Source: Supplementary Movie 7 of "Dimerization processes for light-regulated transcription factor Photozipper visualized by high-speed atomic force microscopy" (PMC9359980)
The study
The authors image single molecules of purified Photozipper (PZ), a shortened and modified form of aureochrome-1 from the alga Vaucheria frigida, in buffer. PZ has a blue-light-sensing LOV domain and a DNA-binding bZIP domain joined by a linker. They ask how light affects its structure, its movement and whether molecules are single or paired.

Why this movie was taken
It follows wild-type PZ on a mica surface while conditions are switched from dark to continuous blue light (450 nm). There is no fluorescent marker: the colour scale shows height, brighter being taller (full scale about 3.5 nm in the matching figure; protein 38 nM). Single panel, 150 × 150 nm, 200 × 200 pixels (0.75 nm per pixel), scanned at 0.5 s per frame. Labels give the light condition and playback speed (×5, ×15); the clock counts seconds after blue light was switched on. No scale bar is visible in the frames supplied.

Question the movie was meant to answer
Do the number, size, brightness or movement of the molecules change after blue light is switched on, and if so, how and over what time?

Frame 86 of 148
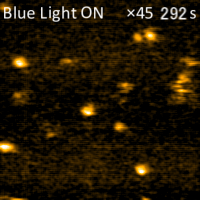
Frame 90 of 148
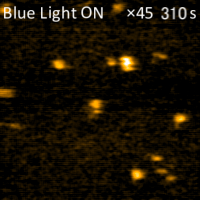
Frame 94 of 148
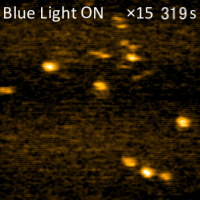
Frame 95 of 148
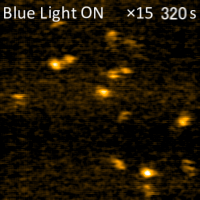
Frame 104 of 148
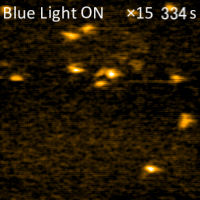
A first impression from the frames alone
A subset of molecules becomes anchored for tens of seconds while neighbours still exchange. Seen: the right-hand site is occupied in nearly every displayed scan from about 310 to 400 s, the lower site from about 274 to 371 s, and the central site from about 329 to 382 s. Low, streaked molecules come and go around them. Most tall molecules in the dark or early light do not hold like this. Inference: two populations coexist, perhaps dimers with two mica contacts and monomers with one, or sticky patches that are refilled. Two-state mobility would be a kinetic readout of pairing that does not rely on particle size.

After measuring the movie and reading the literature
Paired light-sensor molecules sit still; singles wander
Late in blue light, six pair-sized Photozipper molecules in this movie each keep their place on the mica for about 22 to 80 seconds while smaller ones pass within a scan or two, which is the slow-dimer, fast-monomer behaviour the authors already measured and plotted.

Photozipper is a light-sensing transcription factor that pairs in blue light. The first reader saw tall molecules hold their places late in the movie while others came and went, and suggested two mobility classes.

First, what could not be tested. The idea of two mica contacts against one needs LOV-only protein and a dimer-interface mutant, which these movies lack. Tens-of-seconds holds cannot be tested in the dark part (10 s) or in the other movies (11-27 s).

The holding is real. Six sites in this one field each keep a pair-sized molecule, four for about 55-80 s and two for about 22-26 s. The four longest tracks have volumes of 117-144 nm3 and apparent diffusion of 0.35-0.75 nm2/s; they creep rather than stay pinned. Dwells need two components, and holds of 15 s or more are 8 of 80 pair-sized dwells against 0 of 204 smaller ones. Looser linking does give one 68 nm3 track of 15 s, and 72 of 80 pair-sized dwells are short, so size is not a perfect guide.

Part of the contrast is a display effect, since sampling goes from 0.5 to 4.5 to 1.5 s per frame. At a matched 4.5 s lag the late excess survives: 198 of 300 pair-sized molecule-frames stay late, 39 of 149 earlier in light, 1 of 24 in the dark. Drift does not explain it. The tip left tails after about frame 106, but small molecules in the same scans still moved.

Refilled sticky patches fit poorly: the lower and middle sites stay mostly empty after their molecule leaves. Dimers fit well: volumes match the paper's peak, and the permanent dimer S2C shows only slow molecules. Size predicts staying in 3 of 4 other wild-type movies, weakly in dark Movie 5.

The paper already reports this: monomers at 130 and dimers at 2.1 nm2/s, dimer lifetimes of 8.1 s dark and 86 s light, dimers rising in this experiment, and a proposed dimer-specific mica interaction. Mobility as a sign of pairing is the authors' own result. No search hit outside the source described this protein on a surface.

One loose end remains. Pair-sized molecules look more mobile in the dark and early light than later. It rests on few molecules and uncertain heights, and the paper's dark S2C result speaks against it. I rate the finding confirmed but ordinary.

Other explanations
1. Sticky mica patches, refilled. About 7%. For: not every large molecule holds; the left point was also occupied in 25% of dark frames. Against: each of the six sites shows one main block; f21-80 occupancy is near chance; the lower and middle sites stay mostly empty after their molecule leaves. Uncorrected slow drift over minutes limits the earlier comparison.
2. Tip or imaging change. About 5% as sole cause, likely a contributor. For: tails grow in the same period. Against: low molecules in the same scans still leave (stay 0.03-0.18); Movie 6 also shows holds.
3. Sampling change alone. Excluded as sole cause: 198/300 late against 39/149 earlier in light at the same 4.5 s lag. It exaggerates the visual contrast.
4. Drift hiding earlier holds. About 2%.
5. Larger aggregates. About 1%; volumes match the dimer peak.

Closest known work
PMC9359980, the source, opened: nearest known result. Same protein, same movie, same fast-monomer/slow-dimer classes; it reports D and dimer lifetimes. What is left as new is only the form of measurement (dwell fit, site re-occupancy) and an untested size-matched dark/light difference. PMC8184817 (keyword passages only): solution study of Photozipper mutants; no mica or surface diffusion in the passages returned. PMC4721966 (search opening only, not opened): LOV dimerisation of a related aureochrome, no surface mobility in the opening. PMC6255864 (opening only, not opened): HS-AFM diffusion and oligomer size of annexin-V on membranes; related idea, other protein and surface. The five searches gave no other report of this protein on a surface.

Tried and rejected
Common drift. Sampling interval as sole cause. Refilled sticky patches. Strict pinning: MSDs keep rising, so molecules creep. A sharp start of holding at about 315 s: it coincides with the change from 4.5 s to 1.5 s sampling, and late 4.5 s stays vary 0.53-0.94 with a few molecules; not claimed.

